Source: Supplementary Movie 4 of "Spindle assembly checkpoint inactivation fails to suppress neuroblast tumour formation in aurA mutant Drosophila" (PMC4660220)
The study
The authors use fixed and live imaging of neuroblasts (neural stem cells) in dissected third-instar Drosophila larval brains to examine how Aurora A kinase and the spindle assembly checkpoint act on mitosis and cell proliferation.

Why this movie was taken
It follows one dividing neuroblast carrying the aurA14641/aurA17961 allele combination, less severe than the aurA null allele; wild type and other genotypes were filmed for comparison. The cell expresses cyclin B-GFP (green; amount and location of cyclin B) and RFP-histone H2A (red; chromosomes). Three panels, side by side: apparently cyclin B-GFP alone in grey, RFP-histone H2A alone in grey, and the merge. Spinning-disk maximum-intensity projections, one Z series every 30 s, at 25 °C. The clock (h:min:s) runs from -00:10:00 to 00:30:00; in the matching figure, zero is nuclear envelope breakdown. The scale bar is 5 µm in that figure; its length in the movie is not stated. Neighbouring cells are also visible.

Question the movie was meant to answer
How do the level and location of cyclin B change over time, relative to chromosome behaviour, as this mutant neuroblast goes through mitosis?

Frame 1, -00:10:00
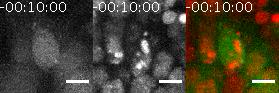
The cell to follow is a neuroblast, a larval brain stem cell that divides asymmetrically, among smaller neighbours. In normal cells, cyclin B accumulates through G2, mostly in the cytoplasm, then moves into the nucleus with Cdk1 around prophase and drives chromosome condensation and nuclear envelope breakdown. Unattached kinetochores then keep the spindle assembly checkpoint on, which restrains APC/C-Cdc20. Once all kinetochores attach, APC/C-Cdc20 destroys cyclin B and securin, allowing anaphase and exit. Aurora A promotes centrosome maturation and spindle assembly, so weakening it should delay attachment. The experiment asks whether cyclin B loss still waits for the chromosomes, and whether it runs to completion.

Ten minutes before envelope breakdown, the neuroblast is probably already in prophase, with much of its cyclin B inside the nucleus. Cyclin B-GFP fills an oval evenly, and a fainter halo, still above tissue background, surrounds it; the oval fits the nucleus and the halo the cytoplasm, although projection blurs the boundary. RFP-H2A forms compact clumps along one side and the lower end of the oval, as condensing chromosomes lining an intact envelope would. In a wild-type neuroblast filmed the same way, nuclear enrichment is only modest until about breakdown, so this mutant nucleus seems to load cyclin B unusually early. No plate or separating sets are recognizable.

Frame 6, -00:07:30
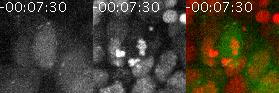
The neuroblast is still in a slow prophase, holding its cyclin B behind an intact nuclear envelope. Cyclin B-GFP keeps the same oval within its fainter cytoplasmic halo, and after a small early drop its total stays steady, so APC/C-Cdc20 has not visibly begun destroying it. A faint point recurs at one tip of the oval; it is probably a centrosome on the envelope, where cyclin B-Cdk1 also gathers in a wild-type neuroblast filmed the same way. The oval becomes slimmer, perhaps because the nucleus turns or is drawn out between its two tips.

The RFP-H2A clumps part over these 2.5 minutes, but this is not anaphase. Both remain inside the cyclin B-rich outline, one over its middle and the other sliding along its lower edge, as condensed chromosomes moving within a nucleus would. The paler nucleus now uncovered beneath the lower clump belongs to a neighbour at another depth. Neither clump yet shows clear further condensation.

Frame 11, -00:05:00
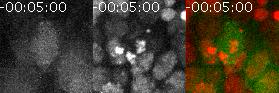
The neuroblast keeps its cyclin B intact and mostly nuclear five minutes before envelope breakdown, so APC/C-dependent destruction has not visibly begun. Cyclin B-GFP fills the oval evenly and its total is unchanged. The oval, probably the nucleus, regains a little width, and its two ends stay tapered. Faint cyclin B points flicker near these ends; separated centrosomes attached to the envelope at opposite sides would produce both the points and the taper, although the signals are weak and intermittent.

The RFP-H2A clump over the middle of the nucleus changes from a compact rod into an irregular, lobed cluster, most clearly in the last minute. It is probably condensing chromatin loosening into separate chromosomes or turning, not an aligned plate. The lower clump slides along the nuclear edge, off the neighbour's pale nucleus, until it touches another bright clump that lies over a neighbour at the cell's flank. Touching in a projection does not make that flank clump part of this cell: it hardly moves and lies outside the cyclin B-rich outline.

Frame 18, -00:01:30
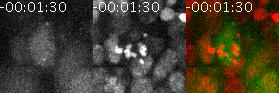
The neuroblast is probably in late prophase, its chromosomes condensing and separating into distinct masses while cyclin B stays high. The compact RFP-H2A cluster opens into several lobes around -00:03:00, and from -00:02:30 a small piece remains apart from it. The second clump stretches into a bent chain. These masses now lie along opposite sides of the cyclin B-rich oval, as condensed chromosomes lining an intact nucleus would, with neither plate nor anaphase order. The clump farthest to the flank still sits with a neighbour's pale nucleus, touching the chain in some frames and not in others.

Cyclin B-GFP shows no sustained loss, so APC/C-driven destruction is not evident, as expected before envelope breakdown. It remains concentrated in the oval rather than in the fainter cytoplasm around it, which means the nucleus has held cyclin B for minutes without breaking down. The oval's lower taper retracts. A faint cyclin B point recurs near the upper tip, and another appears near the lower end at -00:01:30. They are probably centrosomes on opposite sides of the nucleus, but the lower one needs to persist.

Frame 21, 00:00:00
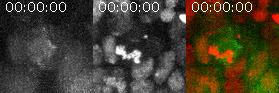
The neuroblast is entering prometaphase: its nuclear envelope is probably breaking down, letting chromosomes regroup as cyclin B spreads out of the nucleus. The separate RFP-H2A masses, with a gap between them until -00:01:00, connect at -00:00:30 and form one lumpy, bent band by zero. Early microtubule capture and transport could gather them this fast, but the band is too irregular to call a metaphase plate. One end of the band touches the flank clump again, as it did before breakdown; the clump itself does not move, so it is probably still the neighbour's. A small dot stays apart, near the edge of the cyclin B-rich region; its owner is unresolved.

Cyclin B-GFP loses its sharp oval outline and spreads, while its total over the whole cell stays the same. Mixing of a cyclin B-rich nucleus with the cytoplasm therefore fits, and destruction does not. At zero, a short bright focus appears at the side away from the flank clump, probably cyclin B at a centrosome or the microtubules it starts to grow, but it must persist. With spindle attachment just starting, the checkpoint should be restraining APC/C.

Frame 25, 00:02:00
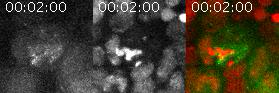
The neuroblast is in prometaphase, building a spindle while its chromosomes are still being captured and moved. Within 30 seconds the RFP-H2A band opens into branches, and at 00:01:00 a piece detaches from its lower arm. The rest tightens into a T-shaped mass, but the detached piece, probably one or a few chromosomes, stays apart through 00:02:00. That suits incomplete attachment or congression, plausible with weak Aurora A, though uncongressed chromosomes are also normal this early.

Cyclin B is concentrating locally rather than disappearing. The diffuse pool becomes streaky and granular from 00:01:00, and by 00:02:00 its brightest grains lie beside the chromosome mass and toward the cell's opposite flank. Cyclin B binding to spindle microtubules, and perhaps kinetochores or centrosomes, would produce this; the poles cannot be placed. The sharp focus at zero broadens within a minute, so my centrosome reading remains unproven. Without a clear overall loss, these changes fit an active checkpoint restraining APC/C-Cdc20.

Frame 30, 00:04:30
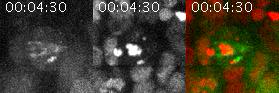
The neuroblast remains in prometaphase, gathering most of its chromosomes into one block. The main RFP-H2A mass draws together from a branched T into a compact block, and as it does so it pulls away from the flank clump: the two part by about 00:03:00, and the clump stays where it was over the neighbour's nucleus. That is congression under way rather than anaphase or a chromosome group being lost. The detached piece stays outside the block, so at least one chromosome is not yet gathered; weakened Aurora A may leave it poorly attached or near a pole, although stragglers are normal this early. A small persistent dot is unlikely to be this cell's fourth chromosome, because before breakdown it repeatedly lay at or outside the edge of the nuclear cyclin B.

Cyclin B persists and moves onto structure. It smooths into a tapered zone, then by 00:04:00 sharpens into fibre-like streaks, probably spindle microtubules, within a fainter rounded cytoplasm. A bright cyclin B spot strengthens beside the detached piece through 00:04:30; an unattached kinetochore or a nearby pole could produce it. Local enrichment with no fall in the total fits continuing restraint of APC/C-Cdc20.

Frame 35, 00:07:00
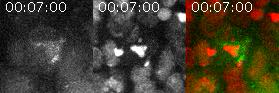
The neuroblast is still in prometaphase seven minutes after envelope breakdown, reshaping its spindle without gathering its chromosomes. Cyclin B-GFP changes from spread-out fibres into a roughly triangular zone around the main RFP-H2A mass, strongest on the side away from the flank clump. From 00:05:30 that mass reshapes from a block into a wedge, its tip toward the brightest cyclin B spot. Microtubule pulling toward poorly organized poles, perhaps more than two, could shape both, but the poles remain unproven.

The detached chromosome piece shifts outward, ending beyond the cyclin B spot from the main mass. Because the piece slides past the spot rather than carrying it along, I now favour a spindle pole over a kinetochore for it; the piece may be stranded behind that pole. The flank clump stays separate.

Cyclin B streaks soften and the spot fluctuates, but any overall dimming is too slight to establish destruction. Chromosomes still off the main mass suit continued checkpoint restraint of APC/C-Cdc20.

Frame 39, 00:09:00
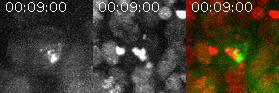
The neuroblast is still in prometaphase, and its cyclin B is gathering into one strong pool where its chromosomes meet part of the spindle. Cyclin B-GFP brightens steadily from 00:07:30 into a compact focus, while the surrounding triangular zone shrinks and fades. The total over the cell does not fall, so this is redistribution, not destruction.

The main RFP-H2A mass moves toward the focus and draws out along it, so that a focus lying clear of the chromosomes at 00:07:00 overlaps their near end by 00:09:00; the mass's side lobe nearly separates at 00:08:00, then folds back. Microtubules pulling chromosomes toward a pole would do this, and a one-sided or poorly separated spindle is plausible with weak Aurora A. But the overlap also suits cyclin B on kinetochores and their fibres, where a wild-type neuroblast filmed the same way concentrates it too, so the focus cannot be called a pole. Smaller cyclin B grains already lie over the chromosomes. The flank clump, the stranded piece and the small dot remain apart; the piece dims, perhaps turning or leaving the imaged depth.

No plate or anaphase has formed.

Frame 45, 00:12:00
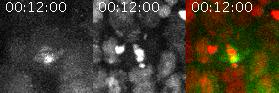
The neuroblast is still in prometaphase twelve minutes after envelope breakdown, with its chromosomes turning as a unit rather than separating. A wild-type neuroblast filmed the same way has entered anaphase by about 10.5 minutes, and the published wild-type average is near 10 [PMC4058087], so this cell is already late. The main RFP-H2A mass swings from oblique to nearly upright and lengthens into a lumpy bar. The stranded piece moves with its lower tip and brightens again, which supports its belonging to this cell and being held by the same spindle. A rotating spindle would explain this, and the bar could be an early, incomplete plate seen edge-on, but no poles are resolved. The flank clump hardly moves, which favours a neighbour as its owner.

Cyclin B resolves from one focus into several grains along the chromosomes by 00:10:00–00:10:30, then regathers over the bar's lower half by 00:12:00. Signal that rides on the chromosomes like this is probably at kinetochores or their fibres, but it does not by itself show failed attachment, since wild-type plates carry cyclin B as well. The total remains close to its level at breakdown, so APC/C-driven destruction is not evident.

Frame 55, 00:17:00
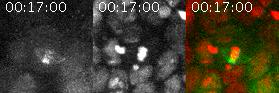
The neuroblast remains in prometaphase seventeen minutes after envelope breakdown, but most of its chromosomes now form something closer to a plate, and its cyclin B has begun a slow decline. The main RFP-H2A mass draws in its upper tip and shortens from a slanted bar into a compact block, with no sister sets separating. At 00:13:00 cyclin B-GFP briefly outlines a fibrous zone on both sides of it, tapering to a small point on the side away from the flank clump. This suggests a roughly bipolar spindle with the chromosomes across its middle.

Congression is still incomplete: the stranded piece no longer follows the mass's tip but drifts toward the flank side, staying apart. The flank clump turns and elongates without moving off its neighbour.

Cyclin B over the whole cell falls by about a fifth between 00:12:00 and 00:17:00 while neighbours barely dim, so this is probably degradation, not bleaching. APC/C-Cdc20 seems partly active with a chromosome still off the plate. In wild-type neuroblasts loss starts only about three minutes before anaphase [PMC4058087]; a gradual start suggests leaky checkpoint restraint or inefficient destruction. The pool on the chromosomes is spared, persisting as grains and then as a focus at the mass's lower edge.

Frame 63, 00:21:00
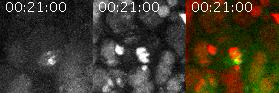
The neuroblast is still in late prometaphase at 21 minutes, with a nearly complete plate that it does not stabilize and a cyclin B store that keeps shrinking. From 00:17:30 the main RFP-H2A block narrows into a bar and tips over from one slant to the other, then by 00:21:00 it broadens into lobes on the side away from the flank clump. The lobes stay joined and no matching set moves away, so this is probably chromosomes shifting or the plate turning, not anaphase onset. The stranded piece swings back beneath the bar's lower end as the bar tips. This undercuts the independent drift I described last time and suggests the piece is still tied to this spindle, yet it never joins the plate.

Cyclin B over the whole cell drops to about two thirds of its early prometaphase level, and cytoplasm and spindle haze fade together while neighbours change little, so APC/C-Cdc20 is probably degrading it slowly. A few bright grains over the mass's lower half decline much less. They probably sit at kinetochores or their fibres, but a wild-type plate keeps such grains until anaphase too, so they prove neither unattached kinetochores nor a fully active checkpoint.

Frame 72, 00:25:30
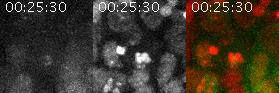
The neuroblast is probably entering anaphase, with APC/C-Cdc20 now rapidly clearing cyclin B that it had already been losing slowly. By 00:22:30 the main RFP-H2A mass narrows into an upright bar, its best metaphase plate so far. It then shortens and widens, and between 00:25:00 and 00:25:30 it becomes two unequal lobes, still joined, moving apart across the former plate. This suits sister chromatids starting to separate, though no full gap proves it.

By 00:24:00 cyclin B is down to about half its early prometaphase level, and the fall then steepens to roughly a quarter by 00:25:30. The haze around the chromosomes fades first, leaving grains that line up along the plate and become short streaks across it by 00:25:00; these suit kinetochores or their fibres. They almost vanish within the next 30 seconds, while neighbours keep their signal, so degradation fits better than bleaching. A wild-type neuroblast filmed the same way also loses its plate grains last, but goes from first loss to anaphase in about three minutes, not more than ten.

The stranded piece stays off the plate until 00:25:00, then blurs. If it belongs here, its attachment satisfied the checkpoint without alignment, or the checkpoint gave way. The flank clump does not change with this transition, favouring a neighbour as its owner.

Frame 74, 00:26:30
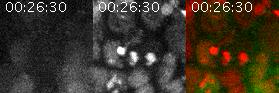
The neuroblast is now clearly in anaphase: separase has presumably cut cohesin, and the spindle is pulling the sister chromatids apart. The joined RFP-H2A lobes part cleanly by 00:26:00, and their spacing grows by about half again by 00:26:30. The two sets look similar in size, with no visible bridge or chromosome left between them, so the lobes I called unequal were probably still resolving.

Below the plate, the stranded piece appears as two faint spots at 00:25:30. By 00:26:00 one lies under each set, and each then moves outward with its set. I had described this piece as merely blurring; more likely its sisters split and travelled to opposite sides, so it was probably bioriented despite lying off the plate.

The last cyclin B-GFP grain on the chromosomes is gone by 00:26:00, while neighbours keep theirs. A faint diffuse haze is still being cleared, falling to about a tenth of its early prometaphase level by 00:26:30. APC/C-Cdc20 is therefore probably fully active, but most of the cyclin B had gone before the sisters parted. The flank clump stays put, supporting its ownership by a neighbour.

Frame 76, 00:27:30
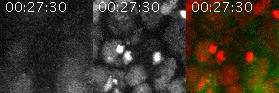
The neuroblast is carrying its sister chromatids toward opposite ends in mid-to-late anaphase. The two RFP-H2A sets separate at a nearly constant rate, moving outward about equally and widening their spacing roughly 1.7-fold within a minute. Chromatid shortening of the distance to the poles and spindle elongation probably both contribute, but unlabelled poles prevent separating them.

No chromosome or bridge is visible between the sets, so this prolonged, imperfectly congressed mitosis appears to be segregating its chromosomes cleanly. The paired spots I traced to the stranded chromosome remain as tails beneath the two sets, then draw in closer, supporting the view that its sisters went to opposite sides.

Cyclin B-GFP has no focus left, and the last diffuse haze fades to almost nothing, leaving the cell darker than the neighbours, which keep theirs. Cyclin B is known to go on being degraded during anaphase in other Drosophila cells [PMC6706241]. Destruction therefore looks thorough, removing Cdk1's activator so that mitotic exit can proceed. One set now nearly reaches the almost stationary flank clump, but nothing shows the clump joining it. Decondensation and cytokinesis are not yet evident.

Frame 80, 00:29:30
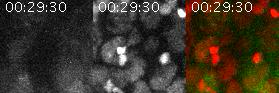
The neuroblast is finishing its poleward chromosome separation and is now in late anaphase or early telophase. The two RFP-H2A sets move apart fastest in the first 30 seconds, then in progressively smaller steps, widening their spacing about 1.4-fold overall. This slowing suggests the chromatids are nearing the poles while spindle elongation tapers off.

Each set tightens into a compact mass. The tail beneath the set nearer the flank clump lingers until 00:29:00, then blends in by 00:29:30; the other set's tail merges sooner. With no bridge or laggard visible between them, this supports both sisters of the stranded chromosome being recovered.

Cyclin B-GFP shows no recovery around either set, so Cdk1 activity probably remains low, permitting mitotic exit. Pale neighbouring nuclei spread closer to the gap between the sets, perhaps as the neuroblast narrows at a furrow, but no membrane marker confirms cytokinesis. One set now abuts the flank clump, though a notch still separates them. Both sets stay bright and condensed, so decondensation has not visibly begun.

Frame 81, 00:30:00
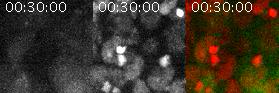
The neuroblast has essentially completed chromosome separation and is probably in early telophase. The spacing between its two RFP-H2A sets grows by only a few percent in these last 30 seconds, continuing the slowdown, with no bridge or laggard visible between them. The far set becomes less compact, with a small outward projection and slightly dimmer chromatin. This could be the start of decondensation or just the set turning, and one frame cannot decide.

The nearer set now shows a dark gap from the flank clump where there was only a notch, which strengthens the clump's assignment to a neighbour. Cyclin B-GFP stays at background around both sets, consistent with continued APC/C activity during exit.

Overall, this neuroblast takes about 25 minutes from envelope breakdown to anaphase, much longer than the roughly 10 minutes usual in normal larval neuroblasts [PMC4058087]. Its cyclin B holds steady for about 12 minutes, falls slowly by half over the next 12, and is then cleared within about three minutes as the sisters part. A checkpoint delay that is eventually satisfied explains part of this. But in aurA mutants removing the checkpoint does not restore normal timing, because Aurora A also promotes cyclin B destruction independently of it [PMC9009772], so inefficient destruction is a second cause. Cytokinesis is unconfirmed.

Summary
In normal cells, cyclin B-Cdk1 drives mitotic entry. Unattached kinetochores then keep the checkpoint restraining APC/C-Cdc20; once that restraint lifts, cyclin B and securin are destroyed. Aurora A helps build the spindle on which attachment depends, and also promotes timely cyclin B destruction independently of the checkpoint [PMC9009772].

From -00:10:00 this mutant neuroblast held cyclin B in an oval that was probably its nucleus, with condensing chromosomes along its edges. Around zero, that pool spread without falling in total and the chromosomes gathered into an irregular band. From 2 to 21 minutes, the chromosomes compacted, turned and nearly formed a plate, with at least one piece left outside. Cyclin B moved onto spindle-like streaks, then into a focus (strongest from about 00:08:30) and grains on the chromosomes. Its total held until about 00:12:00, then fell slowly to about half by 00:24:00. The best plate formed around 00:22:30. The last grains faded by 00:25:30–00:26:00 as the sisters parted, and two similar-sized sets separated without a visible bridge or laggard. Separation slowed by 00:29:30–00:30:00, suggesting early telophase. Cytokinesis was not confirmed.

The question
The movie answers this well for one cell. Location: probably nuclear before breakdown (-00:10:00), spreading around zero, on the spindle and then on the chromosomes (00:09:00), with the chromosome pool lost last. Level: steady for 12 minutes, down about a fifth by 00:17:00, a third by 00:20:00–00:21:00 and half by 00:24:00, then a steep fall to about a tenth at 00:26:30 and almost none by 00:28:00, while neighbours change little. Loss therefore begins more than ten minutes before anaphase, with chromosomes still imperfectly aligned, but finishes as the sisters part. A wild-type neuroblast filmed the same way held its cyclin B to about 8 minutes and reached anaphase by about 10.5. Mutant exit is thus late and cyclin B loss drawn out. The checkpoint probably explains part of this: in a sibling movie of the same genotype, GFP-Mad2 stays on kinetochores to about 19 minutes, and anaphase starts about two minutes after it goes. But an aurA mad2 neuroblast, lacking the checkpoint, still kept cyclin B on its plate for about 31 minutes, so inefficient destruction also matters. Projection prevents exact amounts, and one cell cannot give the range or exclude slippage.

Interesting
A chromosome piece stayed off the plate for most of mitosis, yet paired spots travelled with opposite sets at 00:25:30–00:26:30. Its sisters were probably bioriented without full congression. Moderate confidence; film kinetochore, microtubule and Mad2 markers together.

Cyclin B filled the probable nucleus for at least ten minutes before breakdown, whereas the wild-type nucleus was only modestly enriched until about zero. Nuclear cyclin B may be insufficient to break the envelope quickly when Aurora A is weak, or prophase may simply be longer. Moderate confidence; add a nuclear envelope marker, unprojected stacks and a Cdk1 sensor.

Cyclin B grains on the chromosomes outlasted the spindle and cytoplasmic pools almost until anaphase. Wild-type plates keep such grains too, so they need not mark failed attachment; they may be a pool destroyed last. High confidence in the order, low in the site; co-image a kinetochore marker and measure turnover by photobleaching.

A compact bright chromatin clump beside the neuroblast touched its chromosomes before and just after breakdown but neither moved with them nor split at anaphase. It is probably a neighbour's condensed or dying nucleus. Good confidence; add membrane and caspase markers.

